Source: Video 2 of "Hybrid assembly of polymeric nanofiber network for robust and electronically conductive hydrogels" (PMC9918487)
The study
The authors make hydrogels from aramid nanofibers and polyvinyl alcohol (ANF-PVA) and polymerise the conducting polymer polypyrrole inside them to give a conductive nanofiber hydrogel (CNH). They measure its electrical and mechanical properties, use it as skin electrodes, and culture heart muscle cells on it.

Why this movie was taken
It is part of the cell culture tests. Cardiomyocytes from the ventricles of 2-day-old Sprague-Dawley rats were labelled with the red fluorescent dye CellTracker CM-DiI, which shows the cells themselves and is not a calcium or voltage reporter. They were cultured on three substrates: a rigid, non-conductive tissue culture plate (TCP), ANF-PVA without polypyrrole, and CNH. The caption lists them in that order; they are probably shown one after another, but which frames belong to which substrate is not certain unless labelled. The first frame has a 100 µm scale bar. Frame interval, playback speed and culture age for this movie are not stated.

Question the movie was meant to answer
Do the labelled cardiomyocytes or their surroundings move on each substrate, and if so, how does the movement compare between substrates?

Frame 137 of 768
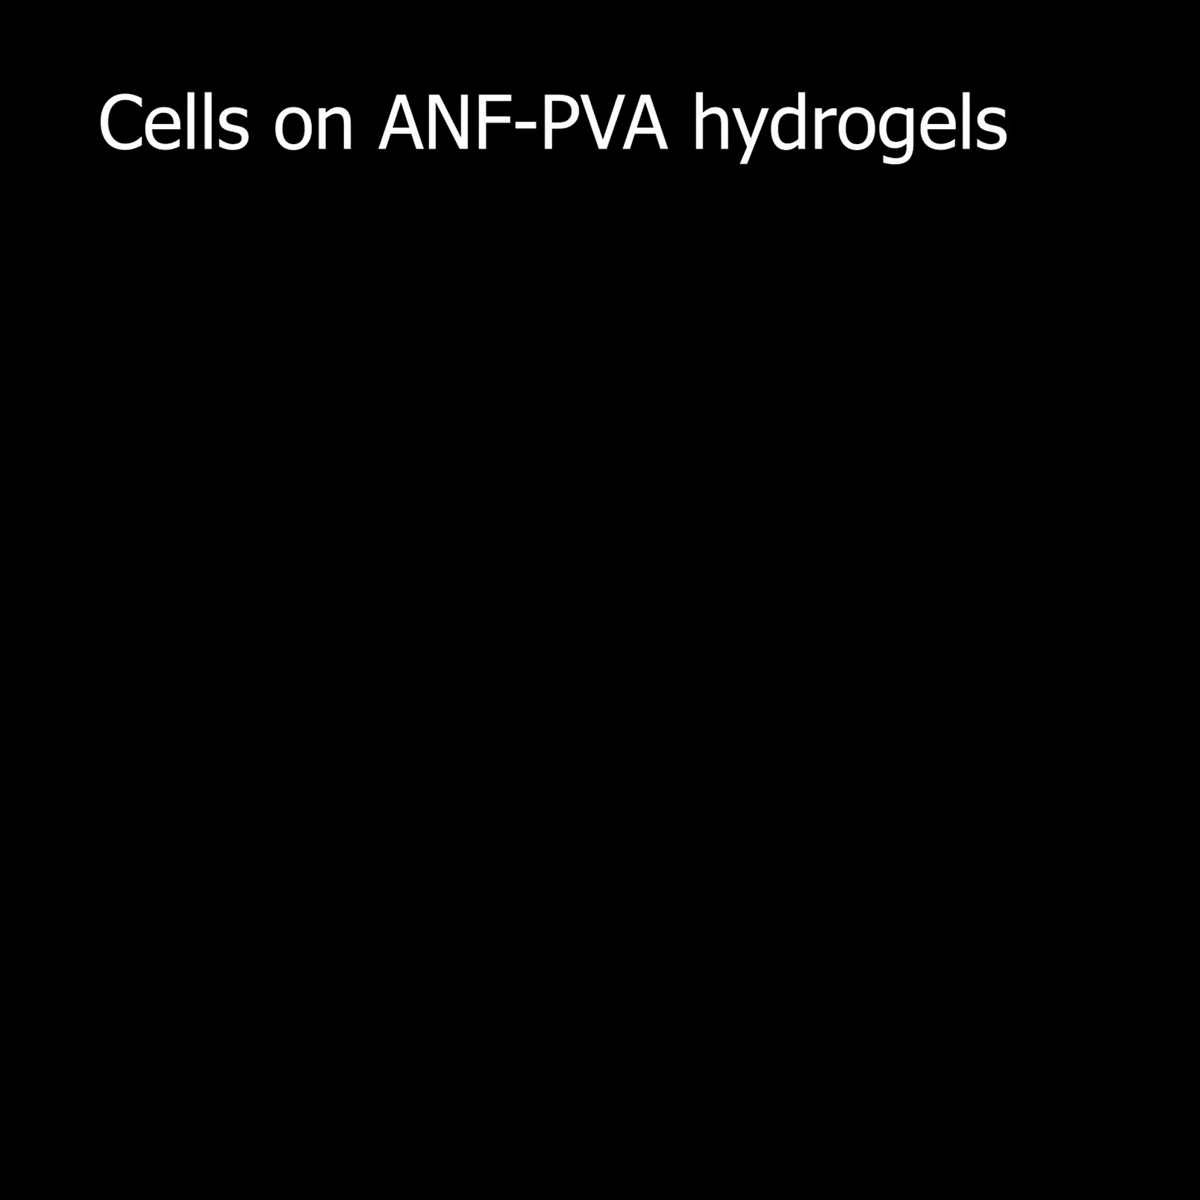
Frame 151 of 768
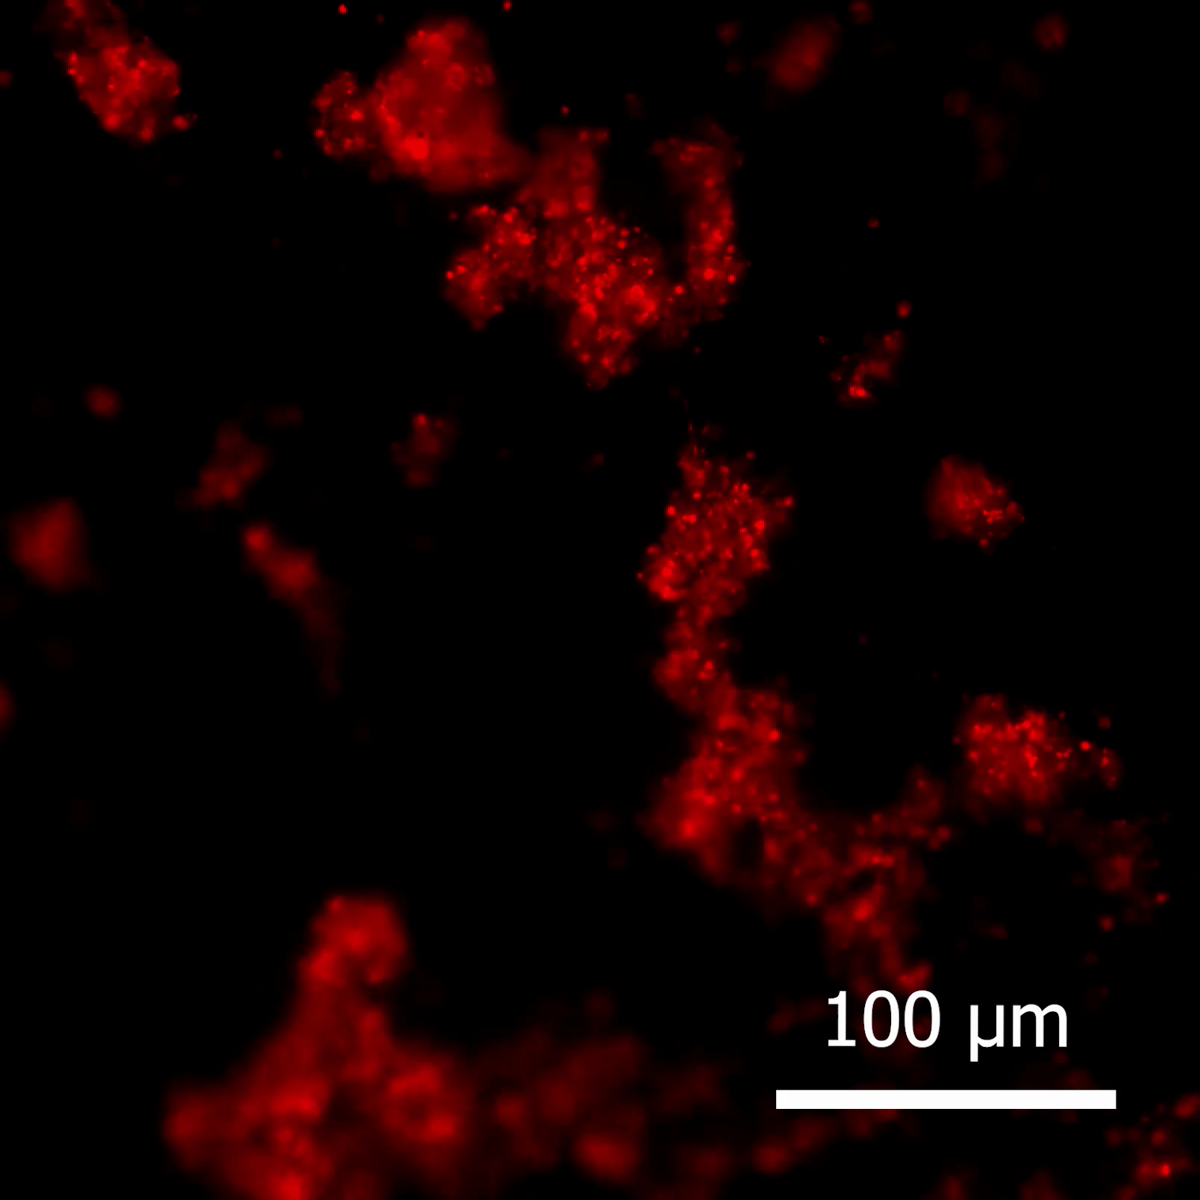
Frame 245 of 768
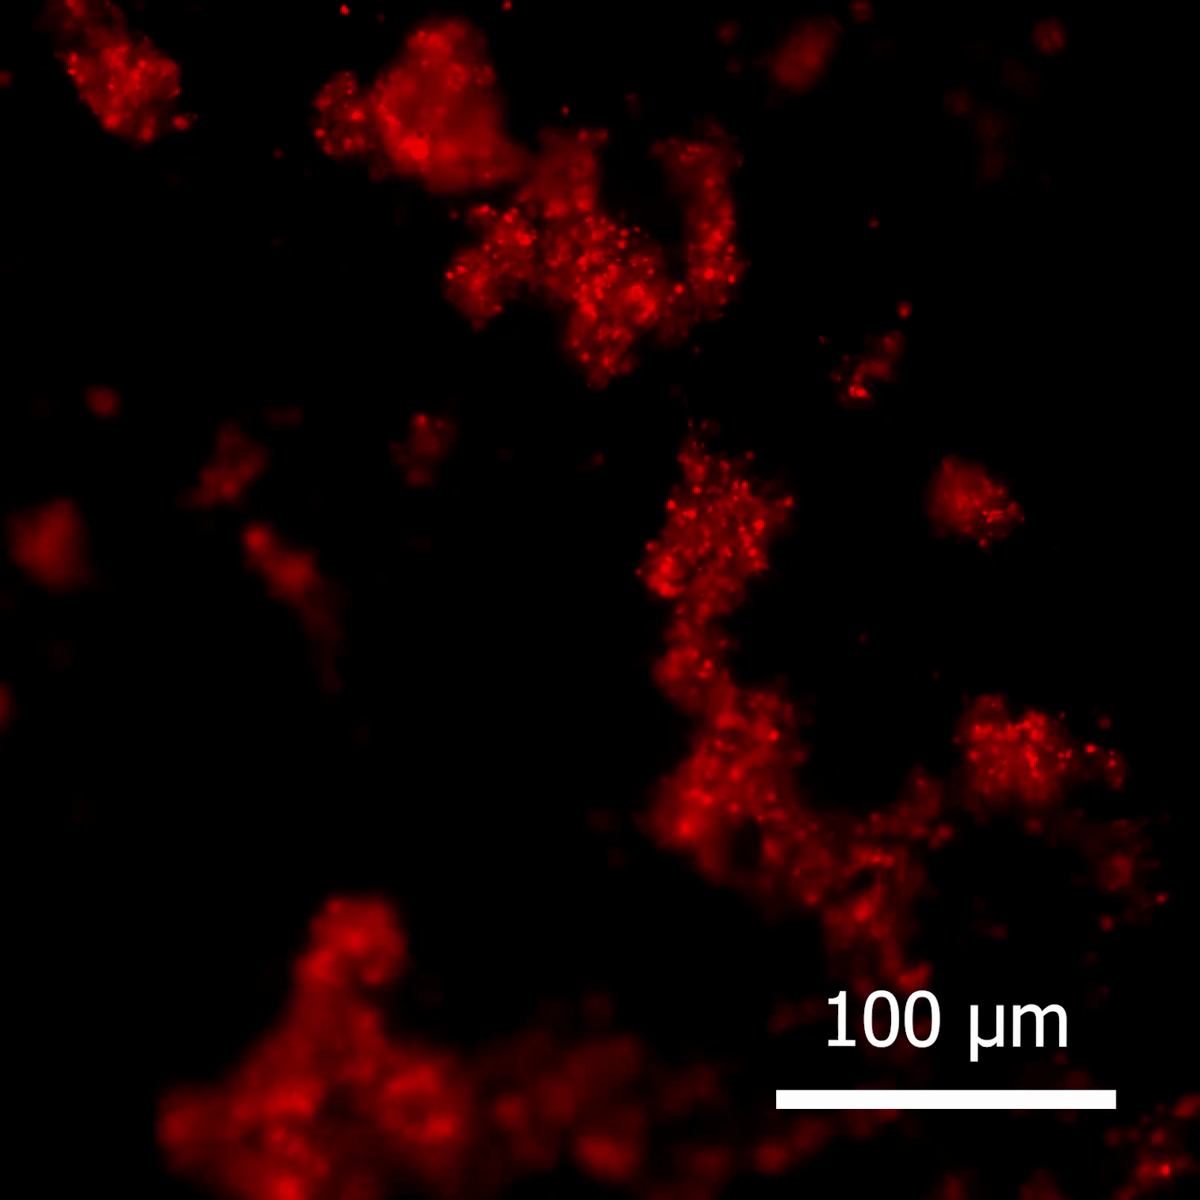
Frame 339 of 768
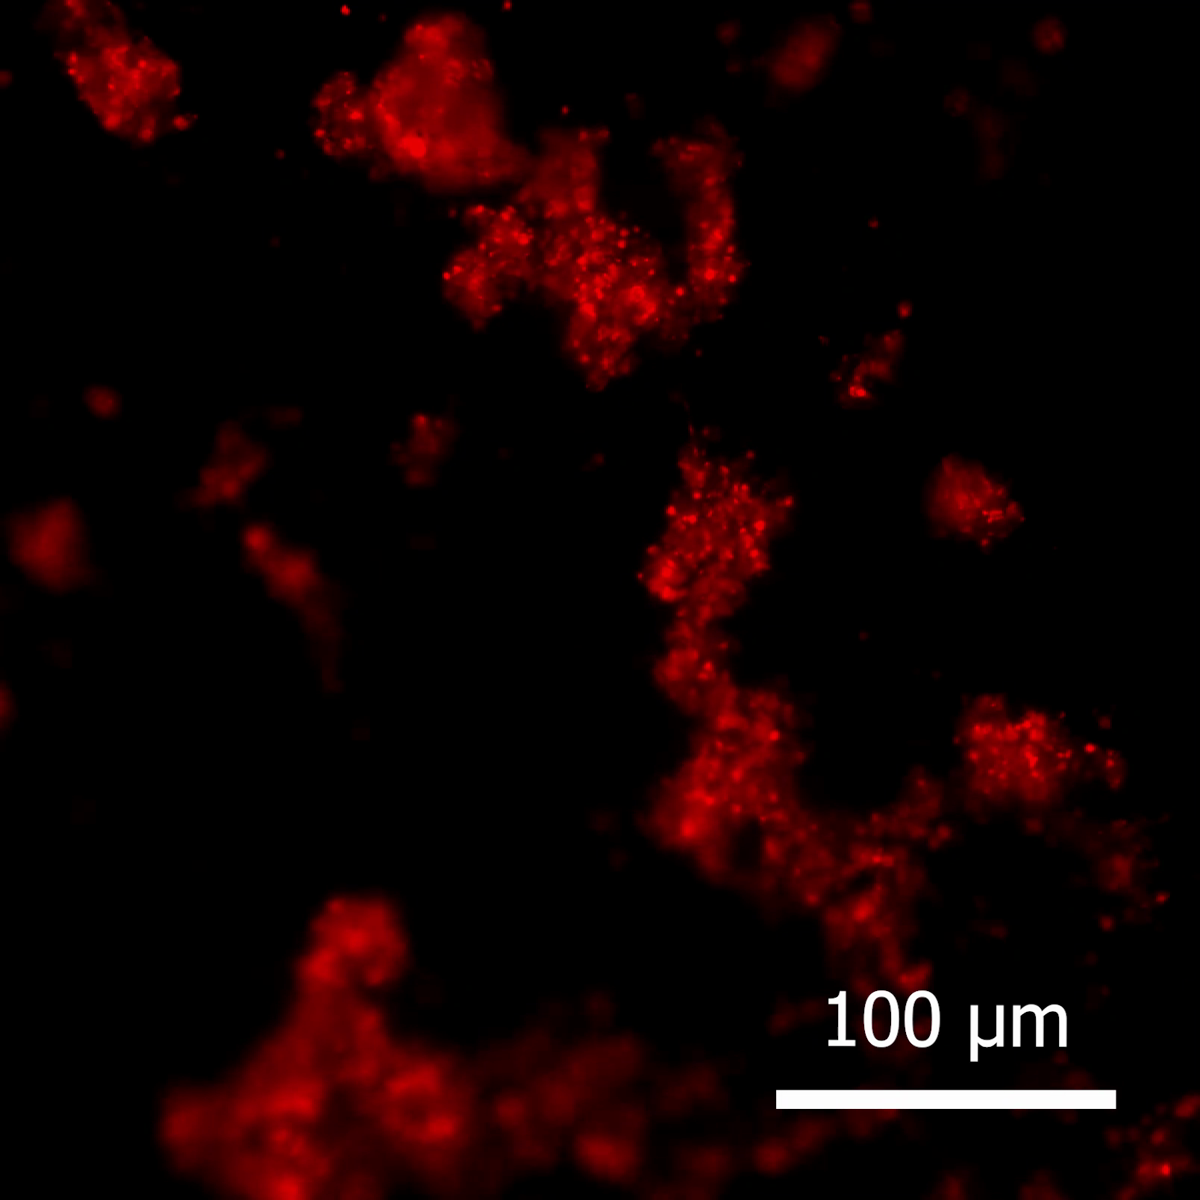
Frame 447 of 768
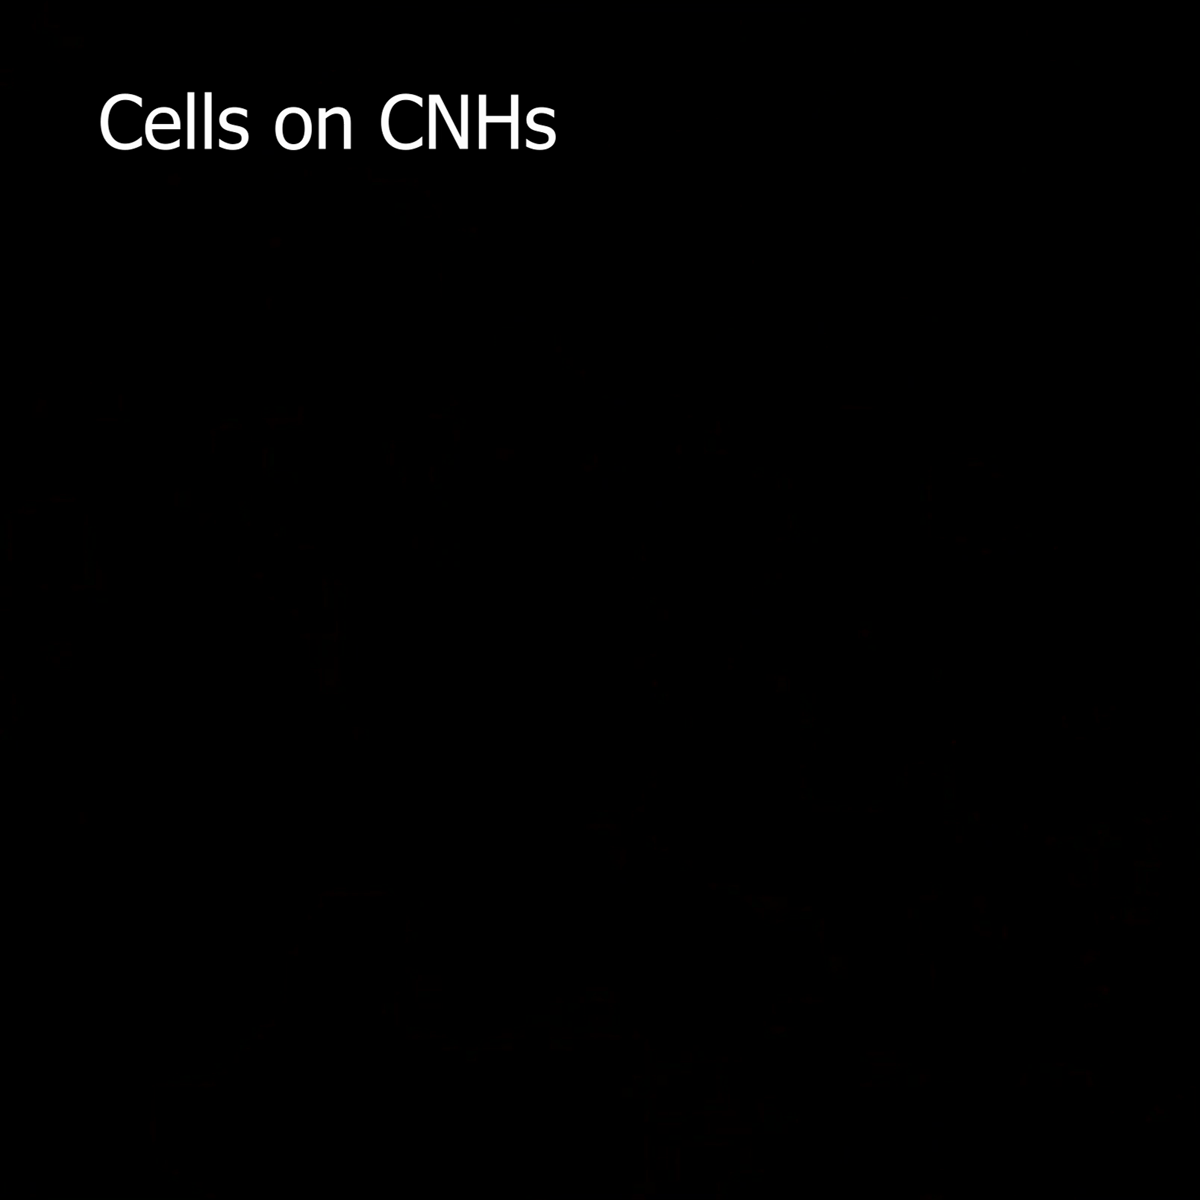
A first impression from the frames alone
The upper aggregate goes from about one beat for two of the strand's to nearly one for one, with no visible merging of the two. Frames, from the motion readings in the notes: the strand contracts about every 8 frames throughout. The upper aggregate starts at 14-16 frames, passes through mixed intervals (8-10 and 13-14), and ends mostly at 8-9 with an occasional dropped beat. The dark gap between them looks unchanged. Established: a narrow link between excitable tissues can conduct 2:1 when downstream cells recover slowly or receive too little current, and a small slowing of the source can restore conduction. Inference: this is a marginal bridge close to its conduction threshold, on a gel without polypyrrole. Alternatives are an accelerating local pacemaker that becomes entrained, small movements added by mechanical tugging, alternans in which every second contraction is too small to detect, or undersampling, because motion was read from every second frame.

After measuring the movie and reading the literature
One heart-cell clump gradually catches its neighbour's rhythm
In one clip of rat heart cells on a soft non-conductive gel, a clump first beat with every second beat of the neighbouring tissue and later, through two-of-three and three-of-four patterns, with most of them, and every one of its tracked beats tugged the neighbour's tip across a gap; how the rhythm crosses the gap is untested.

The mechanism cannot be tested here: the dye reports membranes, not voltage or calcium, and this is one pair of tissues in one clip. What can be tested is whether the upper aggregate keeps time with its neighbour, and it does.

In the ANF-PVA clip small static islets hardly move, while the strand, the lower-left mass and the right cluster each beat 37 times at about 8 frames and the upper aggregate beats 25 times. Marking strand beats as followed or skipped gives 2:1 at first, then 3:2, 3:2, 4:3, 3:2, 4:3, 6:5, then three followed beats. The climb is not strictly monotonic. All 25 upper beats begin 0.3-3.9 frames after a beat of the 8-frame tissue; none of 5,000 uncoupled accelerating pacemakers stayed within so narrow a range, and phase locking (R about 0.79) exceeds both nulls. Locking is weakest in the middle of the clip (R 0.62) but still above the null (p = 0.0004). None of 12 measurable skipped beats hides a small contraction. About two frames seem to be lost at each of three places, in all clusters together.

The first reader's cause is less secure. Delay lengthens across 6 of 6 completed runs, but an uncoupled slower oscillator does that in 93% of simulations, so it does not show conduction block. The source does not slow when 2:1 first breaks (8.0-8.1 frames, then 7.9); it does slow to 8.6-8.8 in the last four beats, which could help the final 1:1 stretch. Strand intervals may be shorter after an upper beat (7.9 versus 8.4; p 0.03-0.13), so coupling may run both ways.

The gap is not empty. A thin labelled process crosses part of it, and the strand tip moves about 4 px, roughly 1.2 µm, toward the upper aggregate with each followed beat and not with skipped ones (AUC 1.0; lower strand 0.50). This shows a mechanical link from upper aggregate to strand. It does not show that pulling triggers beats, and the reverse tug is only about 0.25 px.

The paper does not report this. Fig 5 has no ANF-PVA, and Supplementary Fig 19 shows sparse, troponin-negative cells on ANF-PVA, unlike the beating clusters here. The nearest known work is N:M locking of paced cardiac spheroids, with mechanical pacing on gels close behind. What remains new is a spontaneous drift of ratio on a non-conductive gel. Voltage imaging across the gap, a gap-junction blocker and cutting the process would decide.

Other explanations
1. Coupled intrinsic pacemaker in the upper aggregate that speeds up and becomes entrained. For: rate rises and diastolic relaxation becomes incomplete. Against: nothing that separates it from conduction block; both give N:M steps and delay drift. About as likely as conduction (roughly even).
2. Uncoupled accelerating pacemaker. Rejected: R and delay range.
3. Mechanical triggering through gel or filament. For: tip tug AUC 1.0, upper onset follows strand shortening by ~2 frames, published gel pacing and spheroid synchrony. Against: published gel pacing took ~15 min; the strand's tug on the upper edge at skipped beats is only ~0.25 px. The strong tug measured runs from upper to strand, not in the direction needed. ~30%.
4. Passive tugging mistaken for beats. Rejected: 1-2.5% area strain across the upper body, largest displacement far from the strand.
5. Alternans with hidden small beats. Rejected: 0 of 12.
6. Undersampling. Unlikely for missed beats (half-height width ~4-6 frames, a few ~3) but limits delay values.
7. Lost frames. Present, shared by all clusters; explain some 14-frame intervals, not the ratio change.

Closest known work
Nearest: PMC12900431 (passages opened). hiPSC-cardiomyocyte spheroids driven through a light-paced HEK spheroid show N:M locking explained by phase resetting. Same: subharmonic locking of one cardiac aggregate to a periodic neighbour. Left as new here: the ratio drifts spontaneously within one clip, without imposed pacing, between tissues with a visible gap on a non-conductive gel.
PMC5797104 (opened), describing Nitsan et al.: neonatal cells ~100 µm apart on gel synchronise mechanically; a probe gives bursts of followed beats and pauses. Differs: single cells, theory, minutes-long adaptation.
PMC8313529 (opened): spheroid pairs synchronise through a mechanical link, with irregular periods.
PMC3123623 (opened): two cardiomyocytes joined by fibroblasts lose and regain synchrony; no N:M steps in passages read.
PMC5929561 (opened): conduction across a fibroblast spheroid with ~102 ms delay, or block in 9 of 35; no ratio progression in passages read.
PMC4452796, PMC6610482 and PMC11604727: listings only.

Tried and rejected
- Delay growth as proof of Wenckebach conduction: withdrawn, 93% of uncoupled simulations give it.
- Steady source throughout: withdrawn; last four beats slow to 8.6-8.8 frames.
- Source slowing as cause of the first change from 2:1: not supported.
- Strict one-way drive: not secure; strand interval may depend on the upper beat (p 0.03-0.13).
- Hidden small beats, passive tugging, uncoupled pacemaker: rejected.
- Upper contraction width as recovery proxy: no clear trend.
- Visible change of the gap: none clear; mean intensity 1.29 to 1.44 not interpretable.
- Repeat elsewhere: no suitable pair.
- Rates in real time: not given, frame interval unknown.

